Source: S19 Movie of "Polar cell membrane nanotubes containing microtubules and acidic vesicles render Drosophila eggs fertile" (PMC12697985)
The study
The authors examine Drosophila egg chambers in late oogenesis. Two polar cells, the central cells of the border cell cluster, send a thin protrusion towards the oocyte, where the micropyle (the sperm entry channel of the eggshell) forms. They use genetics and live imaging to study this protrusion and the lysosomes of the polar cells.

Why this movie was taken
It is one of two movies (S18, S19) of the JNK-reduced condition, to compare with controls (S16, S17). It shows a late stage 13 egg chamber, upd-Gal4; UAS LAMP1-GFP; UAS bsk-DN. The driver acts in polar cells; Bsk-DN is a dominant-negative form of the JNK kinase Basket. Green is LAMP1-GFP, a lysosomal marker expressed only in polar cells. Single panel, live confocal. The methods give 100X and one image per 1.5 min; the caption gives about 1 h in total, but the file has 24 frames, so exact timing is unsure. Scale bar 20 µm.

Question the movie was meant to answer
When JNK signalling is reduced in polar cells, where is the LAMP1-GFP signal, and does it move over time?

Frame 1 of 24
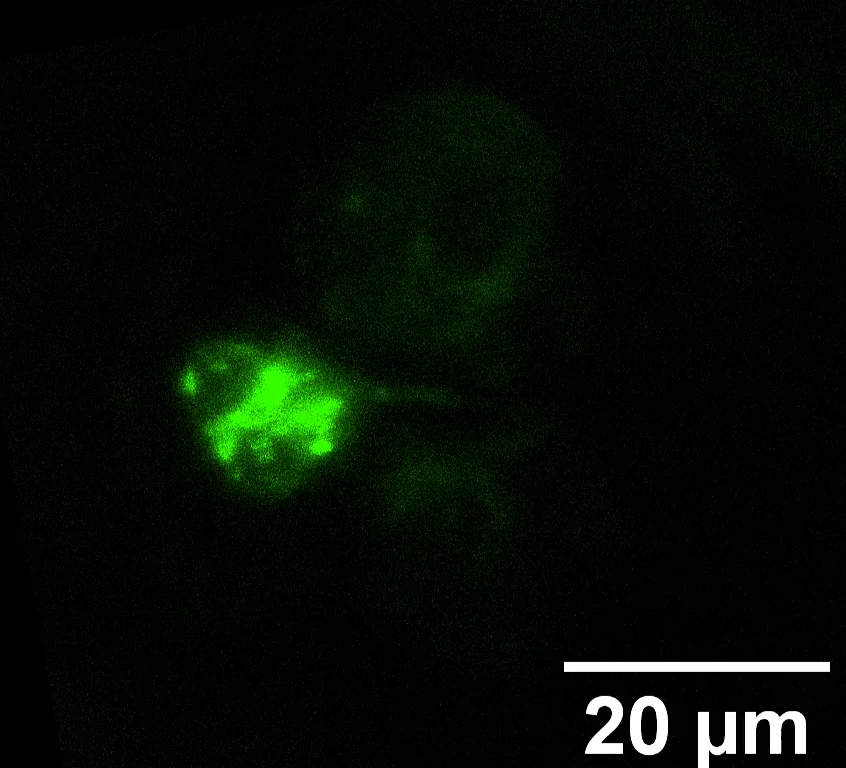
The two polar cells sit at the centre of the border cell cluster, at the front of the oocyte. Late in oogenesis they send a thin shared protrusion toward the oocyte while the surrounding border and follicle cells secrete the eggshell. The micropyle forms around this protrusion, which probably has to be cleared to leave an open channel for sperm. Lysosomes, the cell's degradative organelles, could contribute to that clearance, and JNK often promotes cell remodelling and death in other tissues. Here Bsk-DN lowers JNK signalling in the polar cells, and LAMP1-GFP asks whether lysosomes still reach the protrusion.

At the start, nearly all the LAMP1 compartment lies in the polar cell bodies, a compact unit about 13 µm across. It forms large, merged masses and a few separate puncta around darker areas that are probably nuclei, so lysosomes are abundant but may be crowded or enlarged. The protrusion exists: a faint process runs some 8 µm from the cell bodies, with only one weak spot near its base and no strong lysosomal accumulation. The dim, rounded outlines flanking it are probably neighbouring border or follicle cells seen by background fluorescence. One frame cannot show whether the lysosomes move.

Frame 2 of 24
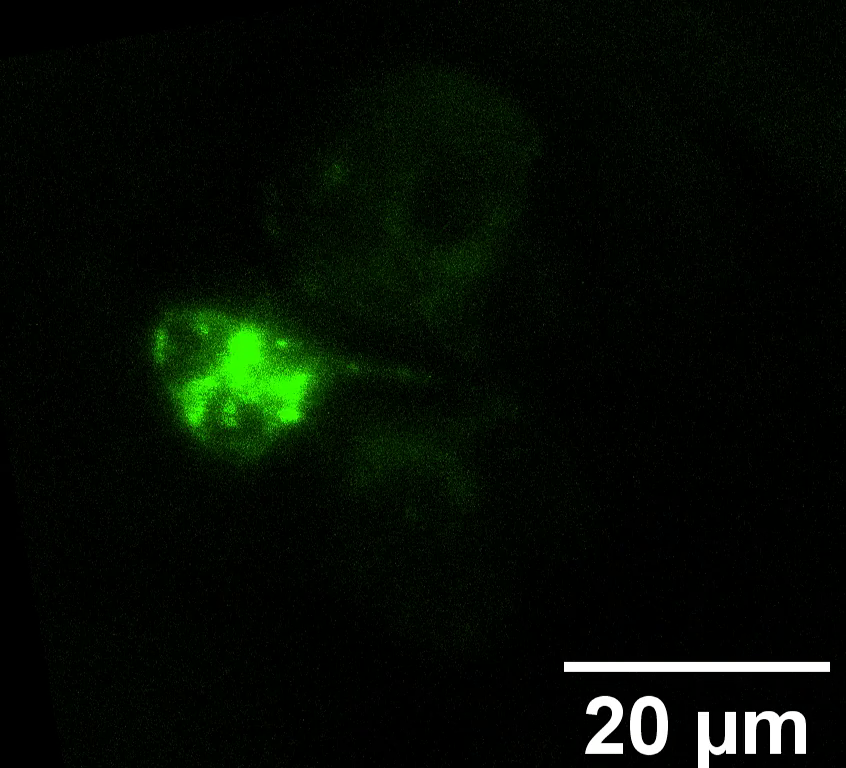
The polar cells keep their lysosomes in the cell bodies, with no clear delivery into the protrusion over this first interval. The cells and their dim neighbours all move about 3 µm in nearly the same direction, so the whole egg chamber shifted, by drift or perhaps contraction of the ovarian muscle sheath, and this is not lysosome transport.

Relative to the cell bodies, the large LAMP1 masses hold their arrangement, while smaller parts change: a punctum near the protrusion side now stands apart from the central mass, and the one at the far edge is dimmer and longer. Small lysosomes may be moving locally, but a slight focus change would look similar.

In the process, the weak basal spot stays about where it was, and a second faint spot is now easier to see farther out. So a little LAMP1 membrane does enter the protrusion when JNK is reduced, but two frames cannot show that it is travelling.

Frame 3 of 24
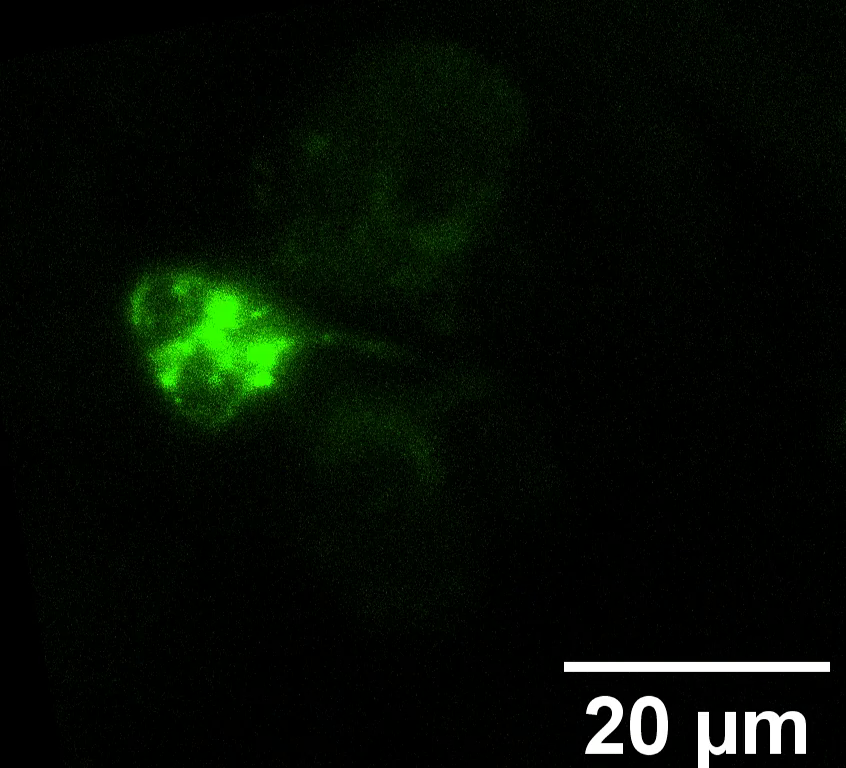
The polar cells still hold nearly all their LAMP1 compartment in the cell bodies, and nothing shows a lysosome advancing into the protrusion. The cells, the process and the dim neighbours again shift together by about 3 µm, so the whole tissue is still moving.

Two rounded dark areas are now clearer, each partly rimmed by LAMP1 signal. They are probably the two polar-cell nuclei, with the large lysosomal masses packed between them and on the side facing the protrusion. Lysosomes can therefore lie near its base without entering in bulk. The masses keep their arrangement, while a cluster beside the lower dark area shrinks to a fainter punctum, through local movement or a small focus change.

The weak spot at the base of the process keeps its distance from the cell bodies. The farther spot now blends into a faint streak, weakening my earlier reading of it as a separate lysosome.

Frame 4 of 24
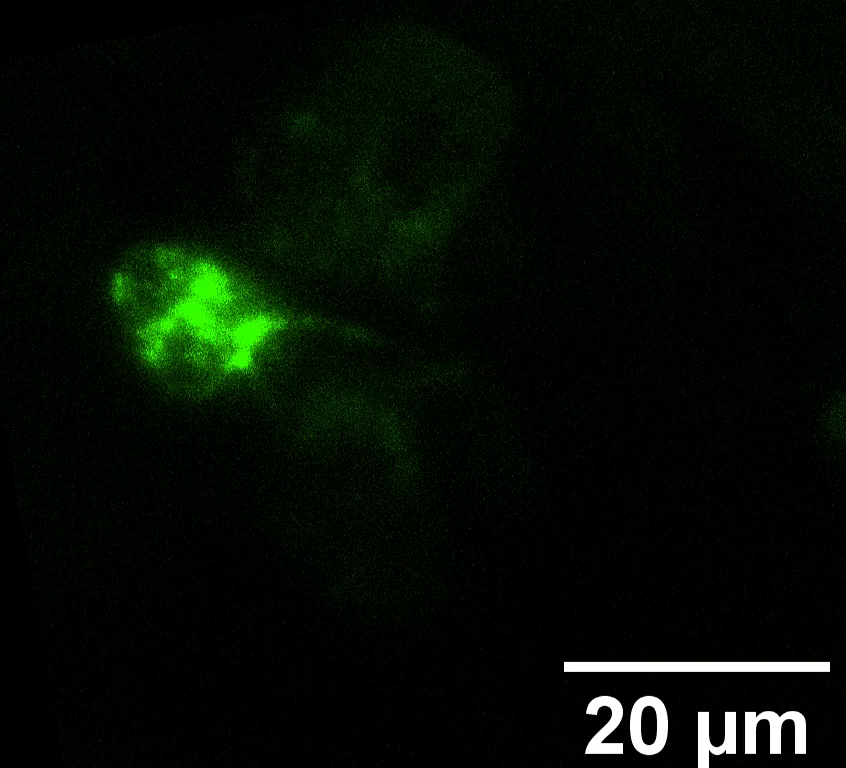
The polar cells still hold their lysosomes back in the cell bodies, and none visibly travels down the protrusion. The large LAMP1 masses keep their places between and beside the probable nuclei while the cells and their neighbours shift together by another 2 µm or so, so these masses are carried with the tissue.

The mass facing the protrusion now tapers slightly more smoothly into its base, by about half a micrometre. This could be a small advance of lysosomal membrane, but several small puncta and the nuclear edges blur in the same interval, so a focus change is as likely.

The weak basal spot is still there, a little broader and dimmer, and within about 0.3 µm of its previous place relative to the cell bodies. A small vesicle or membrane patch is therefore lodged at the entrance rather than moving outward. Beyond it the process holds only a faint, nearly even streak, probably a little LAMP1-bearing membrane or small unresolved vesicles. The protrusion thus persists with reduced JNK, but is poorly stocked with lysosomes so far.

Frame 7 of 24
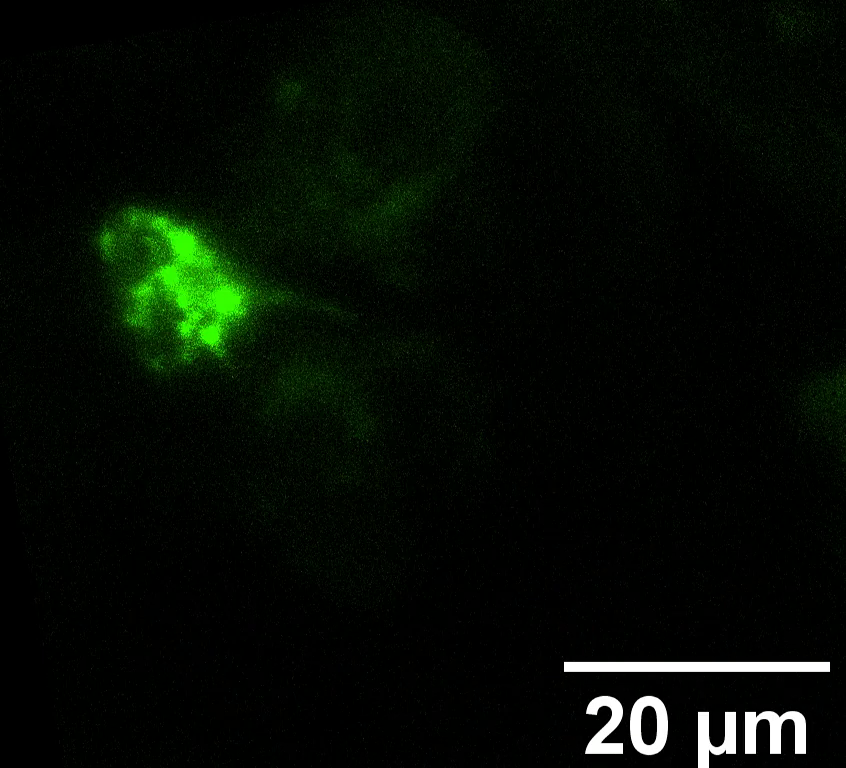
The polar cells rearrange lysosomes inside their cell bodies but still export none visibly. The LAMP1 mass facing the protrusion loses its taper and rounds up, and its lower lobe becomes a distinct body with smaller puncta beside the lower probable nucleus. Merged lysosomes may be separating, or clustered ones moving apart, though a slow focal shift or slight rotation could contribute, since the rim around the upper nucleus also sharpens.

The lost taper argues against my earlier suggestion of a small advance into the protrusion. The weak spot near the protrusion base stays about 4 µm from the centre of the rounded mass for two more frames, moving no more than about 0.2 µm relative to the cells, then fades into the dim streak. It has now held its place, with if anything a slight drift back toward the cell bodies, since the movie began. It is probably a nearly stationary small vesicle or membrane patch that finally leaves focus, rather than one travelling to the oocyte.

The cells, protrusion and neighbours shift together by another 2–3 µm. With JNK reduced, the lysosomes thus remain locally mobile at most, and the protrusion persists without a bulk supply.

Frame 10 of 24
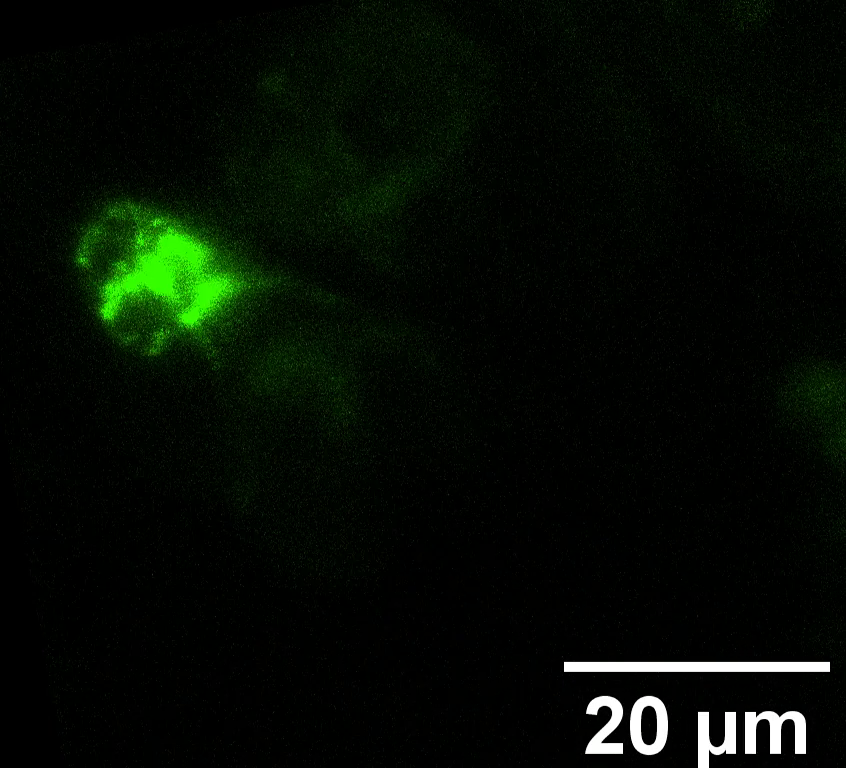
The polar cells pack their lysosomes more tightly inside the cell bodies and still send none visibly into the protrusion. The separate lower body draws in against the mass facing the protrusion, and the two then form one oblique bar. The central masses also join into a broad, continuous territory between the probable nuclei. This weakens my earlier suggestion that merged lysosomes were separating. Clustered lysosomes probably shift against one another, or the optical section now cuts a different level; signal this strong would also hide boundaries, so fusion is not shown.

A thicker LAMP1 band now borders the lower nucleus on the side away from the protrusion, so the compartment is not simply moving toward the oocyte. A focus change probably contributes, because this nucleus sharpens as the protrusion dims. The process remains a faint streak without an advancing punctum, so its dimming does not establish retraction. The cells and neighbours again shift together, by 1–2 µm.

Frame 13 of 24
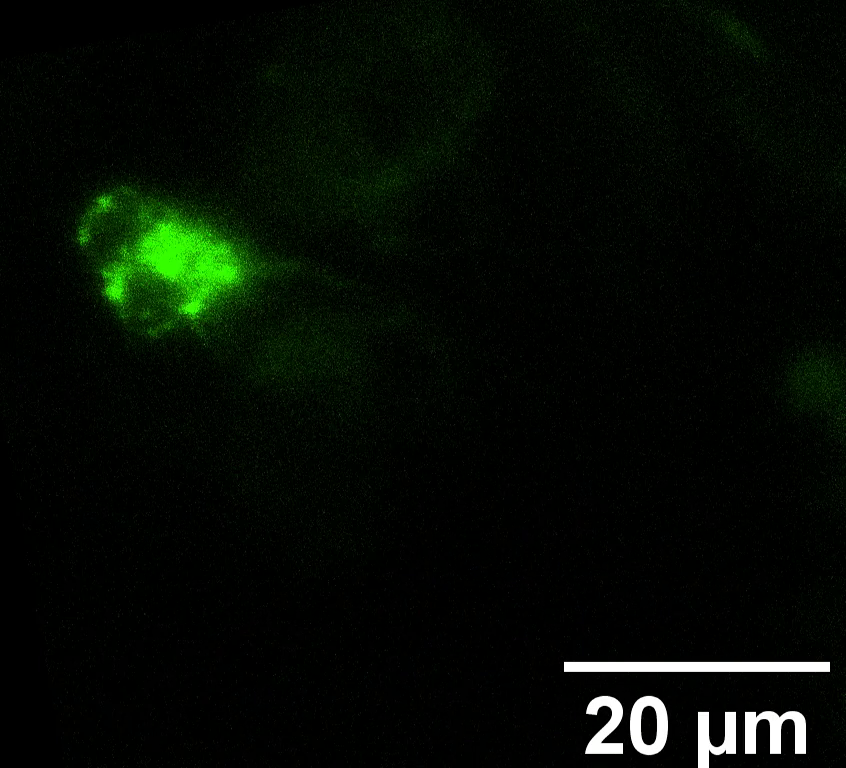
The polar cells gather much of their LAMP1 compartment into one wedge behind the protrusion base, but still load none visibly into the protrusion. The gap between the central mass and the protrusion-facing mass fills first, and the wedge then persists. The oblique bar from the previous note does not last: its lower end becomes a smaller body beside the lower nucleus. This favours shifting, clustered lysosomes over stable fusion, although the gap fills with blurred signal, so lysosomes from another focal level could also account for it.

Around the upper probable nucleus, scattered puncta give way to a smoother rim and then a brighter spot, while the band beyond the lower nucleus thins; small lysosomes may be moving locally around the nuclei. The wedge's tip makes no clear advance relative to the cell bodies, which shift about 1 µm with their neighbours. The protrusion persists as a faint streak, so lysosomes reach its entrance but do not visibly enter in bulk.

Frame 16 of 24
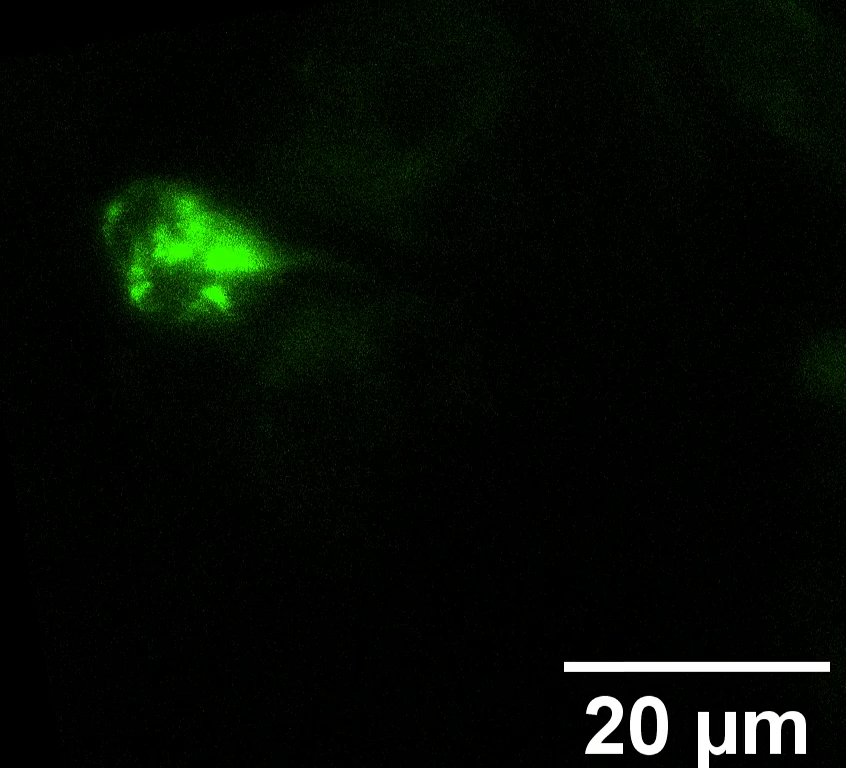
The polar cells break up the wedge behind the protrusion base but still send no distinct lysosome down the process. The central LAMP1 mass loses its dominance and becomes an irregular cluster with an arm along the protrusion side of the upper probable nucleus, while the strongest signal is now in a compact, tapered mass at the protrusion base. The smaller body beside the lower nucleus also stands apart. The wedge was therefore no lasting fused compartment; mobile, clustered lysosomes probably changed neighbours, although a different focal level could contribute, since the lower nucleus blurs as these bodies sharpen.

Lysosomal membrane may be gathering closer to the entrance, but the mass's tip gains less than about 0.5 µm relative to the rear of the cells, too little to call entry. The cells and dim neighbours shift about 2 µm together, so most of the apparent advance is tissue movement. Beyond the base, the process remains a faint streak without a travelling punctum, so reduced JNK still coincides with retention in the cell bodies.

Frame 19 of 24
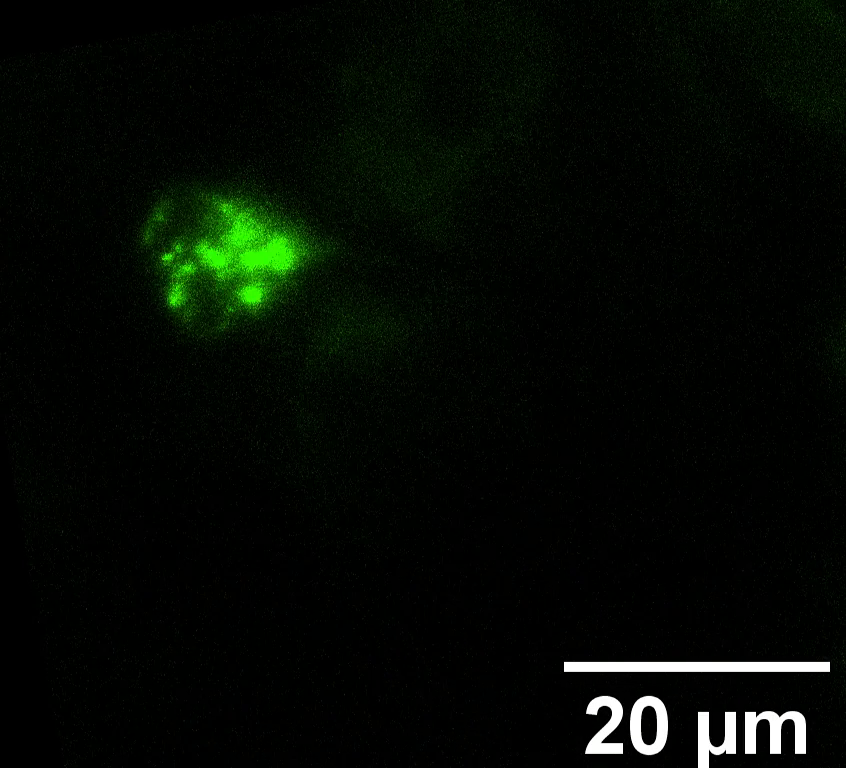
The polar cells keep their LAMP1 compartment in the cell bodies as a set of separate bodies, and none passes into the protrusion. The lower body briefly touches the mass at the protrusion base, then stands apart again as a rounder body, while the central mass shrinks to a smaller cluster. Such brief contact without lasting merger fits clustered lysosomes jostling one another better than stable fusion, though a shifting focal level could also make and break these contacts.

The mass at the base loses its taper and becomes blunt and lobed. Its tip advances slightly less than the rear of the cells, which moves about 3 µm with the neighbours, so the gathering at the entrance that I suggested earlier did not progress to entry.

The streak in the process becomes shorter and dimmer, with no punctum leaving along it. Small puncta between the probable nuclei sharpen meanwhile, so the process is probably slipping out of focus, and retraction is not shown.

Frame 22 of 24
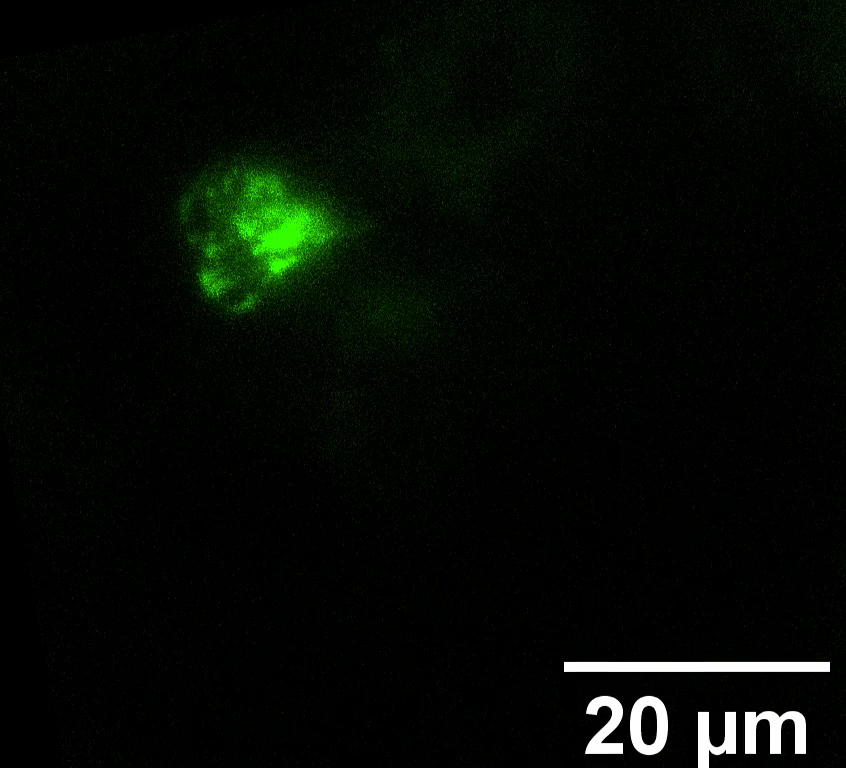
The polar cells draw their scattered lysosomes back into one territory behind the protrusion base, and none is seen entering the process. The central cluster between the probable nuclei first joins the mass at the base. The small puncta behind it then fade, while the separate lower body flattens and comes to lie close against that mass. This resembles the earlier wedge that formed and broke up, so the lysosomes probably cluster and loosen repeatedly. Much of the new signal is blurred, however, so lysosomes from another focal level may contribute.

LAMP1 membrane also thickens along the rear and outer rim of the lower nucleus, so the compartment is not moving wholesale toward the oocyte. The mass regains its taper, but its tip gains nothing on the rear of the cells, as cells and neighbours shift together by about 3 µm. Only a stub of some 1–2 µm now marks the base of the protrusion, sharpening briefly and then softening; the outer process gives no detectable signal. It has probably left the focal plane, but emptying or withdrawal would look the same here, so these frames place lysosomes at the entrance without showing what lies beyond it.

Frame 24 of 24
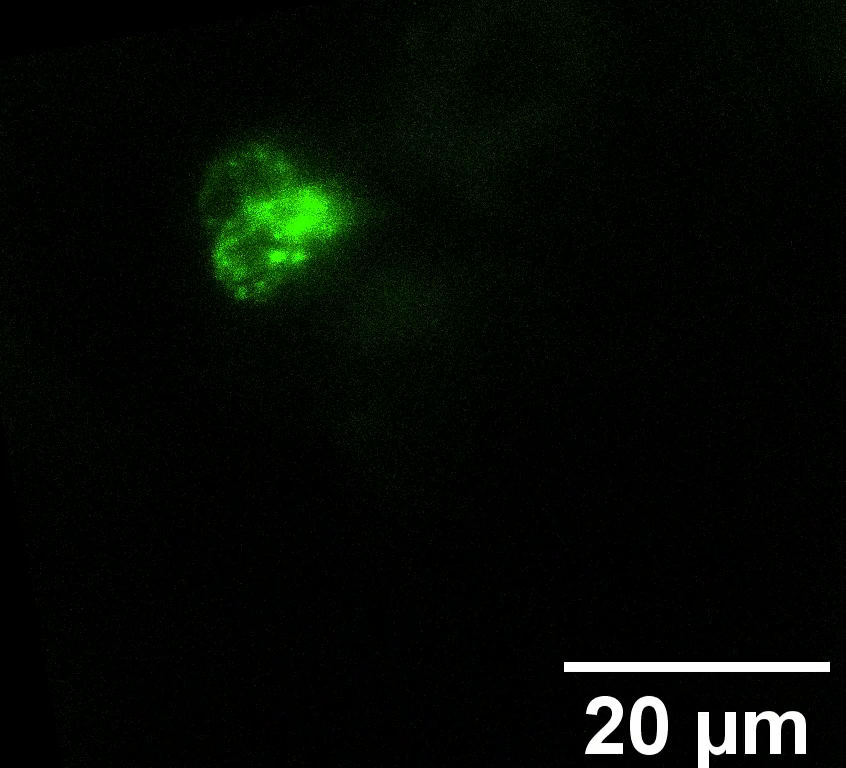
The polar cells end the movie with their lysosomes still clustered behind the protrusion base and none visibly entering it. The lower body that lay against the basal mass proves not to have joined it: it resolves into two puncta, first stacked away from the mass about 0.9 µm apart, then side by side and about 1.6 µm apart beside the lower nucleus. Lysosomes therefore probably still shift locally, although a tilt of the cells could also reorient the pair.

The basal mass becomes blunt, with an arm reaching back between the two probable nuclei, while fine puncta outline both nuclei and a notch at the rear separates the two cell bodies. A changed focal level probably contributes, as even the stub of the process blurs and nothing is detectable beyond it. The tip gains nothing on the rear of the cells; everything shifts by 1–2 µm.

Over the whole movie, with JNK reduced, lysosomes regroup but none is seen to leave the cell bodies. In the study's control movies bright LAMP1 puncta do occupy the protrusion, and in a late stage 13 control they brighten there over time. The contrast fits JNK promoting lysosome delivery, though here it can be judged only while the process is in view.

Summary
The polar cells extend a shared protrusion toward the oocyte, around which the eggshell forms the micropyle. Their lysosomes could help break down or remodel that protrusion. With Bsk-DN lowering JNK signalling, the cells kept nearly all visible LAMP1 compartment in their bodies. The 24 frames cover about 35 min at 1.5 min per image, or about 1 h by the caption.

Frames 1–4 (0–5 min at 1.5 min per image) show large masses between two probable nuclei and a faint process about 8 µm long carrying little LAMP1. One weak spot near its base stays within about 0.6 µm of its place through frame 6, then fades. By frames 10–13 (14–18 min) the masses appear joined behind the protrusion base. They separate in frames 16–19 (23–27 min) and gather again by frames 22–24 (32–35 min), so clustered lysosomes probably shift repeatedly, although focus changes contribute. The whole tissue moves about 13 µm by frame 10, then about 9 µm in a new direction, largely toward the oocyte, so its displacement is not lysosome transport. The process dims progressively from about frame 9, and from frame 19 little but a basal stub of 1–2 µm remains. The neighbours dim by only about a third while puncta in the cell bodies sharpen, so it probably left focus, though emptying is not excluded.

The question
The LAMP1-GFP signal stays in the polar cell bodies, around and between the probable nuclei and up to the protrusion base. It rearranges locally, but I saw no punctum travel along the process. The movie answers partly. Frames 1–8 are the strongest evidence, because the process is visible yet holds only a weak streak and a basal spot that does not advance. Frames 9–18 become steadily weaker evidence, and frames 19–24 cannot exclude entry.

The control movies look different. In S17 (late stage 13), puncta 2–3 µm along the protrusion roughly double in contrast over 20 frames and signal then extends farther out; S13 and S15 also show bright puncta in the protrusion. The outer part of the S17 process was also dim at first, so the clearest difference is the later loading, and brightness scaling may differ between movies. S18 is the same recording as S19 with transmitted light added, so the two JNK-reduced movies show one egg chamber, which cannot by itself establish that reduced JNK causes the retention.

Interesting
1. Lysosomes crowd on the protrusion side but stop at its base while the process is visible (frames 4, 10, 16). Reduced JNK might spare their positioning and block entry, perhaps through missing microtubule tracks or motors. In zebrafish axons the JNK-binding protein Jip3 links lysosomes to dynein, but lysosome position there did not depend on JNK activity (PMC3585007), so the link may be indirect. The location is fairly certain, the block is a guess. Imaging microtubules and a membrane marker alongside LAMP1, in this genotype and controls, would test it.

2. The large masses seem to join and part (frames 10, 19, 24). This could be tethering, brief fusion or only changing focus; I have low confidence in any one. Fast z-stacks would separate real contact from focus, and photoconverting one mass would show whether its contents mix with others.

3. LAMP1 signal rims both probable nuclei (frames 10, 24). It could be small perinuclear lysosomes, or reporter held in the endoplasmic reticulum by overexpression. The rims are clear, their identity uncertain. An ER marker, endogenous LAMP1 and an acidity dye would distinguish these and show whether the bright masses are degradative.

